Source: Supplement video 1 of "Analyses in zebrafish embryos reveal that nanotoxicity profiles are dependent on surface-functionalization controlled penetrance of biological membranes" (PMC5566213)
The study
The authors expose zebrafish embryos to mesoporous silica nanoparticles carrying different surface groups (amino, polyethyleneimine, succinic acid or polyethylene glycol), in the medium or by microinjection, and assess survival, blood circulation and where the particles go.

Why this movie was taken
Blood circulation was scored by eye as normal or abnormal under a stereomicroscope with bright-field illumination. This movie is a reference recording of an untreated embryo, with no nanoparticles. It shows part of the trunk/tail of a living 3-day-old zebrafish in a single greyscale view, with no fluorescent marker described. Strain, mounting and anaesthesia are not stated for this movie. Zeiss SteReo Lumar V12 stereomicroscope, 80x total magnification. Recorded at 30 frames per second and displayed at 20, so playback is slower than real time; 203 frames, which would be about 7 s of real time if every recorded frame was kept. No clock or scale bar is visible in the frames supplied.

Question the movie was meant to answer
What does blood circulation look like in the trunk of an untreated 3-day-old zebrafish embryo under the stereomicroscope?

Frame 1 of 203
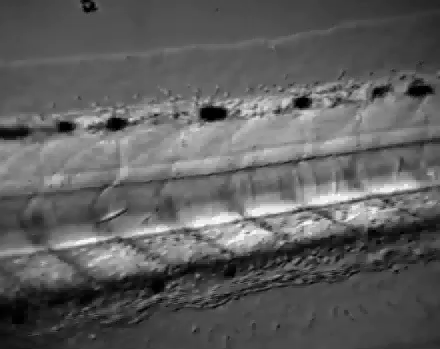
This is the circulatory loop of a 3-day-old zebrafish tail, seen through transparent tissue. The heart drives blood tailward in the dorsal aorta beneath the notochord, and the caudal vein, with its plexus, returns it toward the heart. Fine intersegmental vessels run along the somite boundaries and link this axis to the dorsal side. At this age, as known from other work, red cells carry haemoglobin, but the larva still gets most of its oxygen by diffusion through the skin, so embryos can survive with poor flow. That makes circulation a readout separate from survival, and this untreated fish sets the normal reference for the nanoparticle tests.

The body plan looks intact: the notochord runs as a straight rod between two dark edges, segmented muscle lies on either side with oblique somite boundaries ventrally, melanophores dot the dorsal midline, and thin fin folds border the tail. Below the ventral muscle, a dark band, probably ventral pigment, borders a grainy strip that is probably the caudal vein and surrounding blood-forming tissue. Its grains could be blood cells, stromal cells or skin texture. With no label, contrast comes from refraction and pigment, so a still frame cannot show flow; moving grains will identify the blood.

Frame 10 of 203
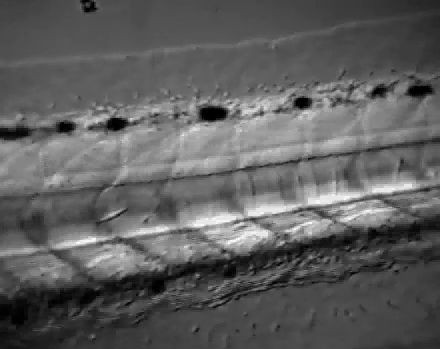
The heart is driving a pulse of blood through the tail. In the dorsal aorta, just beneath the notochord, separate dark grains move along the vessel at about two somite lengths per second for the first few frames, so they are red cells in flow. They then stretch within two frames into smooth lengthwise streaks, as expected when the ventricle ejects, and by the end coarser streaks suggest that the peak has passed. The cells travel toward the narrower end of the body, which fits tailward arterial flow. Melanophores, notochord and somite boundaries hold still, so tail movement does not explain the change.

The ventral strip answers the earlier question: grains in its lower portion travel the opposite way, toward the head, which marks it as the caudal vein. Venous blood is steadier, at roughly three somite lengths per second, and quickens slightly only after the aorta has surged. Rounded grains along its upper edge stay put and are probably stromal or blood-forming cells.

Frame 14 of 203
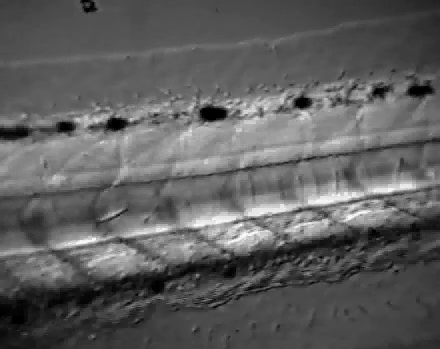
The heart is probably past its ejection, so its driving pressure falls and blood in the dorsal aorta slows. The smooth streaks beneath the notochord break up over these few frames into shorter marks and then separate dark grains, as red cells ease from about four to under three somite lengths per second. They still move tailward, so this is run-off after the pulse rather than a stop. The return of resolvable cells suggests a repeating pulse, but a beat cannot be timed until the next surge arrives.

The caudal vein has hardly slowed: its blood keeps moving toward the head near the fastest pace seen so far, and by the end it outpaces the aorta. Venous flow that stays high while arterial flow falls points to a damped and delayed pulse, as elastic vessels and small-vessel resistance would produce.

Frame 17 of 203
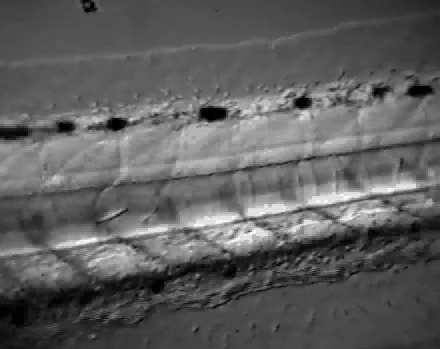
The heart has not yet sent its next pulse into the tail, and arterial pressure is still running down. In the dorsal aorta, red cells stay visible as separate dark grains and slow a little more, from under three to about two somite lengths per second, close to their pace at the start of the movie. They keep drifting tailward, so arterial flow does not stop even late in the beat. Blood probably continues to leave the elastic arteries through the small vessels while the heart refills.

The caudal vein now slows too, from about 3.4 to 2.9 somite lengths per second, a much smaller loss than in the aorta. Its lower channel shows fine striping, which is probably partly a scan-line effect and marks movement rather than cell shape. The rounded grains along the vein's upper edge stay in place while blood moves below them, strengthening the reading that they are resident tissue cells.

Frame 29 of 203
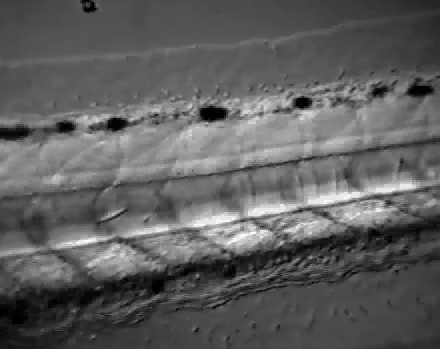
The heart delivers another ejection in this interval, and its driving pressure is falling again by the end. In the dorsal aorta, red cells stay separate for about two frames, then blur within another two into an almost smooth band at several times the slow speed. They return gradually as streaks and finally as coarse dark marks, still moving tailward. This surge follows the first by about 15 frames, which gives a rate near 120 beats per minute if no frames were dropped. The quick rise and slower fall fit ejection followed by run-off through small vessels.

The caudal vein lags: its blood is slowest just as the aorta surges, picks up over the next few frames, and remains fast as the aortic cells reappear. The delay is about 0.1 s. A pressure wave damped by elastic vessels and small-vessel resistance would explain it, since red cells need not cross from artery to vein that quickly. Along the dorsal midline, the dorsal longitudinal vessel surges almost together with the aorta, so the pulse also reaches the small vessels.

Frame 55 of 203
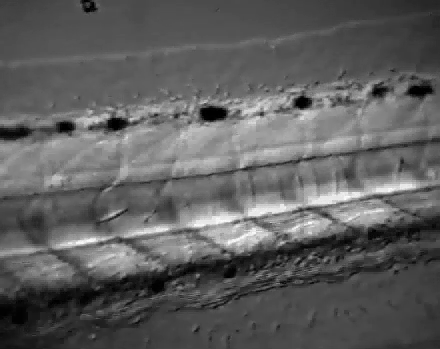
The heart keeps beating regularly, so blood in the tail passes through two more slow phases and two fast ones. In the dorsal aorta, red cells stand out as separate dark grains, blur into a finely streaked band, reappear as grains, then blur again. The two surges are 15 frames apart, matching the earlier spacing and keeping the rate near 120 beats per minute if no frames were dropped. The caudal vein stays out of step, slowest as the aorta surges and fastest several frames later, which supports a delayed, damped pulse.

The intersegmental vessels are carrying blood, as small dark cells pass along them one or a few at a time. In the curved vessel over the notochord they climb away from the aorta, so it acts as an artery. In its tailward neighbour they descend, so it acts as a vein. In other zebrafish larvae, such arteries and veins are joined by the dorsal longitudinal vessel and usually hold only one or two cells each (PMC5747476).

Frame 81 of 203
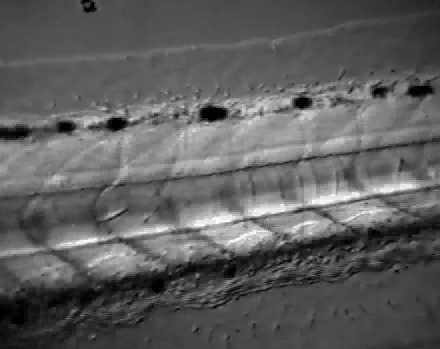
The heart keeps a steady rhythm, driving the tail circulation through two more slow phases. In the dorsal aorta, red cells change from streaks to separate dark grains, blur again under faster flow, return as short dark marks and grains, then fade into a nearly smooth band. The two surges are again about 15 frames apart, so each beat takes about 0.5 s if no frames were dropped. The caudal vein carries blood toward the head throughout and varies far less, slowing most just as each aortic surge begins.

Red cells enter the intersegmental vessels unevenly. Several climb the curved artery over the notochord close together with the first surge, and more follow near the second, while other cells descend in its tailward neighbour. Along the dorsal midline, the dorsal longitudinal vessel surges with each beat and nearly stalls between them. Its flow parts at one point, some toward the head and some toward the tail, probably where an intersegmental artery feeds it.

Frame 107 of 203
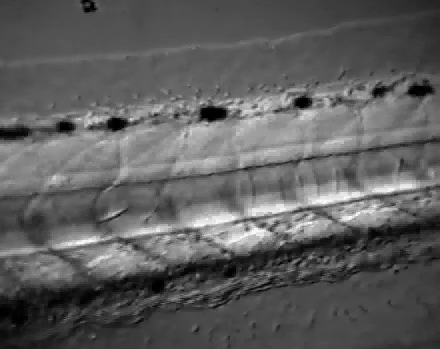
The heart holds its rhythm: one surge is peaking in the dorsal aorta as this interval begins, and another follows about 15 frames after it. After each, aortic blood passes through streaks to separate dark red cells, which by the end are clearly resolved along much of the vessel. Both ends of the visible aorta surge and slow together within one frame, so the pressure pulse crosses these few somites faster than the movie can time.

The caudal vein slows only slightly and still moves toward the head at nearly three somite lengths per second when arterial flow has fallen to about two. Venous return therefore continues when arterial flow is slowest, probably because elastic vessels release stored blood between beats.

In the visible intersegmental vessel nearest the head, a train of about five red cells descends toward the vein over half a second, while fewer cells climb its tailward neighbour, the curved artery. The supply of red cells is therefore uneven between vessels and from moment to moment.

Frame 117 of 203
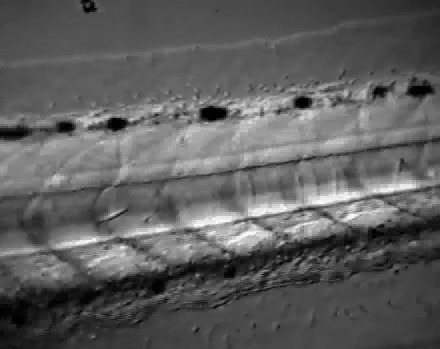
The heart delivers most of one more beat to the tail, and the aortic pulse looks lopsided: blood speeds up abruptly, then slows gradually. Red cells that were separate dark grains in the dorsal aorta become lengthwise streaks within two frames, about 0.07 s if no frames were dropped, and are almost smoothed out one frame later. Fine streaks then persist and coarsen over the next several frames, but the cells are not yet fully separate. A quick ventricular ejection, followed by pressure draining through the small vessels while the elastic arteries recoil, would explain this shape, although peak speed is blurred and only roughly known.

The caudal vein again peaks later. It is slowest as the aorta surges, then regains long streaks while aortic flow is already falling, consistent with the delayed, damped pulse. The dorsal longitudinal vessel surges with the aorta and then slows. The outlines of the curved intersegmental artery and its neighbour hold steady over the notochord, and few red cells cross them during this short interval.

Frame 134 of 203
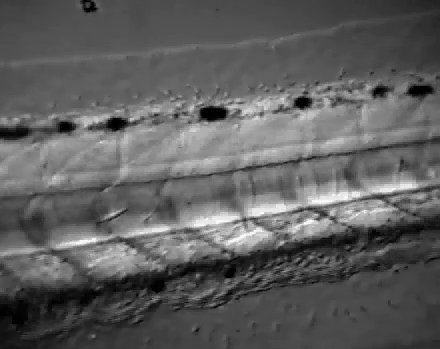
The heart sends one more full pulse through the tail, and its uneven shape repeats. In the dorsal aorta, red cells finish slowing into separate dark grains, then give way to fine lengthwise streaks within about two frames. The streaks coarsen over the next six to nine frames until cells begin to stand out again at the end, while other stretches remain streaked. A second abrupt rise and slow fall supports quick ventricular ejection followed by gradual run-off through the small vessels.

The caudal vein is slowest as the aorta speeds up, and its blood moves fastest about four to six frames later. The delay thus remains roughly 0.1 to 0.2 s, if no frames were dropped.

Individual red cells cross the small vessels in both directions: they climb the curved intersegmental artery over the notochord and descend in its tailward neighbour. Dorsally, they quicken along the dorsal longitudinal vessel with the same pulse. These opposite movements show that small-vessel loops are carrying blood from artery to vein.

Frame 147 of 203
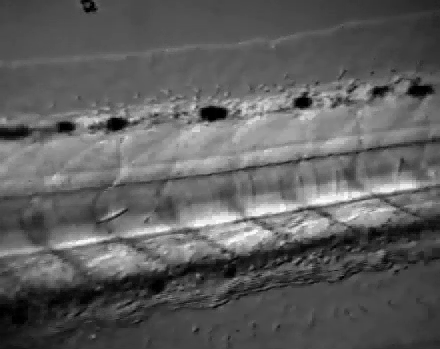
The heart drives another pulse through the tail, and by the end its pressure is probably falling again. In the dorsal aorta, red cells finish slowing into separate dark grains, stretch into streaks within two frames of the surge's start and blend into an almost smooth band a few frames later. They stay finely streaked for several frames, and dark marks then begin to reappear in some stretches. The rise to the smoothest phase is thus a little less abrupt than in the previous beats, up to about 0.15 s if no frames were dropped.

The caudal vein is at its slowest as aortic cells begin to streak. It then speeds up, with long streaks along its lower channel that persist as the aorta coarsens, again fitting a delayed, damped pulse.

Several red cells climb the curved intersegmental artery in quick succession, where fewer passed during the last beats, while others descend in its neighbour. Both vessels are open, and their red-cell supply varies from beat to beat.

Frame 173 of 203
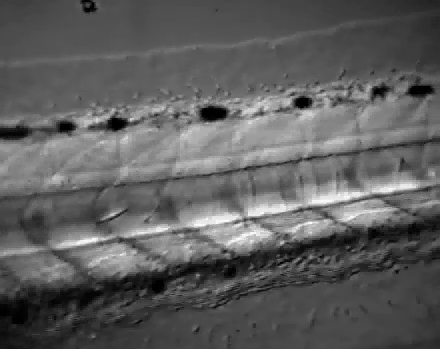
The heart keeps its rhythm through most of two more beats, with the tail's arterial flow passing through two slow phases and two fast ones. Red cells in the dorsal aorta stand out as separate dark grains early on, blur into a nearly smooth band, coarsen through streaks into dark marks, then smooth out again and end finely streaked. The two surges are 15 frames apart, so the rate is still close to 120 beats per minute if no frames were dropped.

The caudal vein keeps moving blood toward the head throughout. At the end it is near its fastest, although aortic flow is already falling from its peak, which again fits a pulse about 0.1 s late.

Red cells climb the curved intersegmental artery over the notochord and descend in its neighbour, singly or a few at a time. The two vessels carry blood in opposite directions at once, so they work as the outward and return limbs of the small-vessel circulation rather than taking turns.

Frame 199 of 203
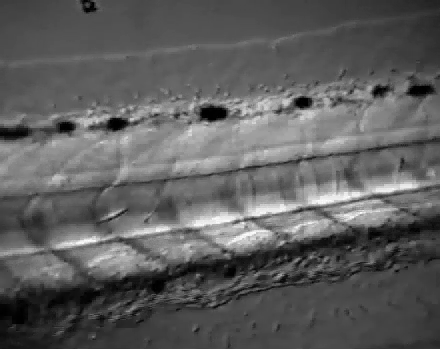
The heart completes nearly two more beats, and the tail's arterial flow follows each one. In the dorsal aorta, fine streaks coarsen into separate dark red cells, smooth out within about four frames, coarsen into dark marks again and end almost smooth. The caudal vein looks different at the two ends of this interval: long-streaked and fast at the start but coarse and slow now, although the aorta is fast both times. The aorta has only just surged now, so this is an earlier point in the beat, before the delayed venous pulse arrives. Two beats therefore take longer than these 26 frames, close to 30, in keeping with about 120 beats per minute if no frames were dropped.

Several red cells climb the curved intersegmental artery close together early on and slow near its dorsal end, then clear within about half a second. This brief crowding did not block the vessel, since more cells climb it later. For this untreated fish, normal circulation means regular arterial pulses, damped venous return and red cells passing through open small vessels.

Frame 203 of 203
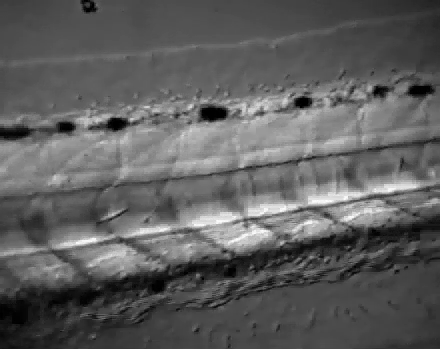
The heart's latest pulse now reaches the venous side while arterial flow begins to ease. In the dorsal aorta, blood stays almost smooth for about two frames, then coarsens into lengthwise streaks, though red cells are not yet separate. Meanwhile blood in the caudal vein speeds up by about a third, and its coarse, wavy texture becomes long streaks along the lower channel, clearest in the last two frames. This supports the last note's reading that the venous pulse was still to come, and a lag of about 0.1 s if no frames were dropped. The rounded cells along the vein's upper edge stay put.

Along the dorsal midline, the dorsal longitudinal vessel is in its fast phase, as expected just after an ejection. The outlines of the curved intersegmental artery and its neighbour are unchanged, and red cells are still passing in other intersegmental vessels. The movie ends mid-beat, with artery, vein and small vessels all still flowing, as expected for an untreated reference fish.

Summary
The heart drives blood tailward through the dorsal aorta beneath the notochord, and the caudal vein carries it back toward the head; red cells can be followed in both directions. Over about 6.8 s, if no frames were dropped, 14 arterial surges arrived about 15 frames apart (14–15.5), or close to 120 beats per minute. Aortic red cells slowed to about two somite lengths per second late in each beat (frames 1–3, 17–18 and 107) but never stopped. They blurred at peak flow (frames 5–7, 20–22 and 200–202), which was roughly four times faster. Acceleration took 2–5 frames and slowing about ten, which fits quick ejection followed by gradual run-off through small vessels.

The caudal vein varied only between about three and four somite lengths per second, with its pulse about 0.1 s late, consistent with elastic vessels and small-vessel resistance. Red cells climbed some intersegmental vessels and descended others, joined by a pulsing dorsal longitudinal vessel. Muscle, notochord and melanophores held still, so body movement does not explain these changes.

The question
In this untreated embryo, normal circulation means regular tailward arterial pulses, continuous headward venous return and red cells passing singly or in small groups through open small vessels, with no lasting stoppage seen. The movie answers the question clearly for this qualitative, by-eye score. Frames 17–29 show an aortic surge and its decline, frames 82–96 a train of red cells in an intersegmental vein, frames 173–187 brief crowding that clears in an intersegmental artery, and frames 199–203 venous flow picking up.

It answers only partly in quantitative terms. Direction, slow-phase speed and rhythm can be measured, but blur leaves peak aortic speed approximate, and the missing scale bar limits speeds to somite lengths. Rate depends on the stated frame timing; one frame (11) nearly repeats the one before it. One fish, with unstated anaesthesia, cannot define the normal range.

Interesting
1. The caudal vein keeps a delayed, shallow pulse and is slowest just as the aorta surges. This could reflect pressure transmitted through elastic vessels and small-vessel resistance, although venous wall motion or heart suction could contribute. I am sure of the lag, which recurs in every beat, and unsure of its cause. High-speed imaging of labelled red cells together with the heart, before and after changing heart rate, would test it.

2. Neighbouring intersegmental vessels over the notochord carry red cells in opposite directions, and the dorsal longitudinal vessel parts its flow toward head and tail, surging with each beat and nearly stalling between. This matches arterial and venous segments joined dorsally, as known from other larvae (PMC5747476). I am fairly sure of the directions; why red cells arrive in uneven groups is a guess, perhaps chance partitioning at branch points. Red-cell and endothelial reporters, with a plasma tracer, would test this.

3. Rounded cells along the vein's upper edge stay put beside moving blood. They may be stromal or blood-forming cells of the caudal haematopoietic tissue, where stromal cells are known to line the venous plexus (PMC9977867). I am fairly sure they are resident over these seconds, but their identity is a guess. Stem-cell, macrophage and stromal reporters with longer imaging would test it.

